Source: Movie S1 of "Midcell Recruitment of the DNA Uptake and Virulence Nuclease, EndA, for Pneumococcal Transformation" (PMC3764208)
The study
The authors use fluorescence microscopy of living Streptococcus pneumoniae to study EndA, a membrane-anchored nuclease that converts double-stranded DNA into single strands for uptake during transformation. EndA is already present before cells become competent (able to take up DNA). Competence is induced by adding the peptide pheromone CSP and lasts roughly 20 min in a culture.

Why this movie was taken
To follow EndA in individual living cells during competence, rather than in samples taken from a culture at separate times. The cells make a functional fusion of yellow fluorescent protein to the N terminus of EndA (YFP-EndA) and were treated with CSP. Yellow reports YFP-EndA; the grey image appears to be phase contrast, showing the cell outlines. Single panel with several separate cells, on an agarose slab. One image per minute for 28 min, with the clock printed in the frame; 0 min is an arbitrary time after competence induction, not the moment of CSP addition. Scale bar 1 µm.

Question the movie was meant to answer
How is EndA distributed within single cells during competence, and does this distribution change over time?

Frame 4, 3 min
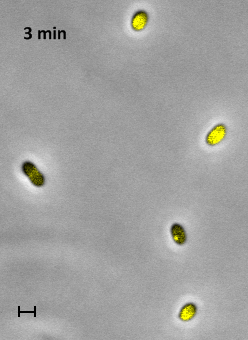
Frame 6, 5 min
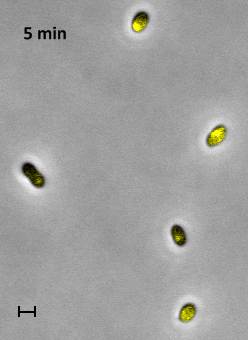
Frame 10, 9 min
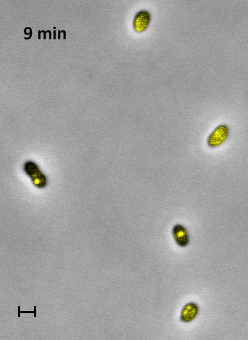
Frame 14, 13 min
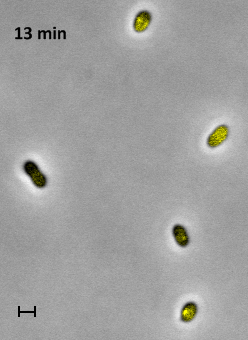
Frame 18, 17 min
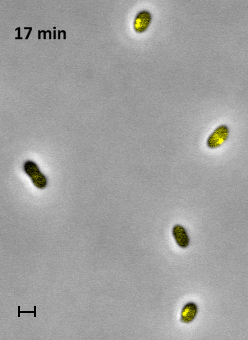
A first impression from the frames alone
EndA clusters recur at about the same axial level but on opposite flanks, as if using or circling a ring off midcell. Seen: YFP-EndA foci form on one flank at 3 min, near the cell axis at 4-5 min, toward the opposite flank at 7 min and again at 12 min, and back on the first flank at 19-20 min. By eye, these all lie roughly a quarter to a third of the way from midcell to the same pole. The 9 min focus, just across midcell in the other half, is the clear exception. Known: a membrane protein can move around the circumference, and in other work pneumococcal transformation proteins are organised at midcell. Inference: a simple midcell anchor fits poorly. One cluster may travel around a circumferential track, or several capture sites may share one ring, perhaps linked to a wall-growth zone. The 3 to 7 min sequence, flank to face to opposite flank, is the best hint of rotation, but the two patches at 6 min and one-minute sampling also allow dissolution and re-formation. The notes treated these shifts as wandering and did not compare axial level.

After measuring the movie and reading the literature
DNA-uptake enzyme clusters reappear around the middle
In one bacterium, clusters of a DNA-processing enzyme fade and come back at several places in a broad belt around the cell's middle, on both sides of the cell, but they do not keep one level and pictures a minute apart cannot show whether they follow a ring.

The tests that would show a ring or rotation, a labelled division ring and second-scale 3D imaging, cannot be run on this movie, and the test that can be run goes against the first reader's claim.

Membrane-bound EndA gathers into brief clusters in competent pneumococci. The first reader proposed that in one short cell these clusters keep a single off-centre level while changing flank. The clusters are genuine: the smoothed peak reaches 2.7-7 times the cell median against 1.3-1.5 in the opening frames (seen). The change of flank is also genuine, from -0.22 µm at 3 min to +0.13 at 12 min and -0.20 at 19 min.

The single level is not. With each focus counted once and the small yellow-phase offset removed, 4 of 7 events lie in the proposed band, and only 3 of 7 lie outside the paper's midcell bin. Axial and lateral scatter are equal, 0.138 and 0.136 µm. The count of four bright episodes out of five in one half is expected 37.5% of the time. Nor is there a steady turn at 3-7 min: implied angles are -47, -6, -20 and +11 degrees, and a second patch is present at 6 min.

Some axial restriction remains. The short, left and bottom cells (3 of 5) are tighter than random membrane sites; top and right are not. Against the paper's own focus distribution the short cell is borderline (P=0.049; 0.024 or 0.11 with other definitions), and the four unconstricted cells together give 0.044. These are post hoc. Only 1 of 5 cells, the constricted left one, combines one level with both flanks, and its foci sit near a daughter midcell.

Rotation is untestable here. By inference, at the 20-30 nm/s reported for pneumococcal septal enzymes and FtsZ a cluster would cover half a circumference or more between frames.

The simplest reading, about 70% likely, is dissolution and re-formation in a broad midcell belt, free around the circumference. The paper already says that foci last a few minutes and can re-form at a different position, citing this movie; Figure 1C plots off-midcell foci and Figure 1E further cells; it proposes midcell wall growth as the assembly site. None of its nine figures separates axial from lateral position within a cell. Cause and any link to a division ring remain untested; reuse of one ring zone is about 15% likely.

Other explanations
1. Several capture sites sharing one ring. For: tighter axial scatter than random membrane sites in 3 of 5 cells (short P=0.011, left 0.016, bottom 0.028; not top 0.46 or right 0.18). Against: known midcell preference explains much of this; equal axial and lateral SD in the short cell; events span 0.54 half-length; width profile is symmetric with no displaced equator. The left cell is the best case but lies near a daughter midcell, as the paper scores. About 18%.

2. One cluster rotating on a track. For: 3 and 7 min lie on either side of the axis. Against: order reverses between 4 and 5 min, two patches at 6 min, first flank again at 8 min. At about 20-30 nm/s (septal synthases, FtsZ) a cluster would go 1.2-1.9 µm of a roughly 2 µm circumference per frame, so the needed test cannot be run. About 3%.

3. Passive wandering of one persistent cluster. For: possible at 3-5 min. Against: focus-free minutes. About 7%.

4. Registration, display clipping or front/back projection. Changes the exact off-midcell distance but does not create the foci. About 2% as whole cause.

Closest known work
Nearest: PMC3764208 (source, opened). Same protein, cells and movie; reports re-formation at different positions and the axial distribution. Left as new: only the separate axial and lateral measurement per cell, which does not establish a ring.

PMC6386697 (opened, passages): FtsZ (about 32 nm/s) and PBP2x:FtsW move around pneumococcal division rings. A possible track; no competence protein in the passages read.

PMC12214887 (opened, passages): in competent pneumococci septal synthases (about 20 nm/s before CSP) slow, FtsZ (about 30 nm/s) does not; ComM moves with the septal complex. A keyword search for EndA and ComEA returned no passage.

PMC10564135 (opened, passages): B. subtilis uptake pili form all over the surface; different species and protein.

PMC8727766 (opened, passages): pneumococcal competence pili; no EndA position data found.

PMC8923214 (B. subtilis ComEA tracking): could not be opened.

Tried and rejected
- One common axial level in the short cell: rejected, 4 of 7 events in the band, axial SD equals lateral SD.
- Rotation at 3-7 min: not shown; angles -47, -6, -20, +11 degrees.
- Displaced equator: width profile is symmetric.
- Misregistration as the whole cause: about 0.4 px in this cell against 2-4 px offsets.
- Same rule in all cells: 1 of 5 has one level with both flanks.
- An earlier event merging averaged 7-9 min together and made the short cell look tighter (SD 0.071 µm); splitting events raised it to 0.138 µm.
- Not runnable here: second-scale 3D imaging, a ring marker, a cell count beyond five.

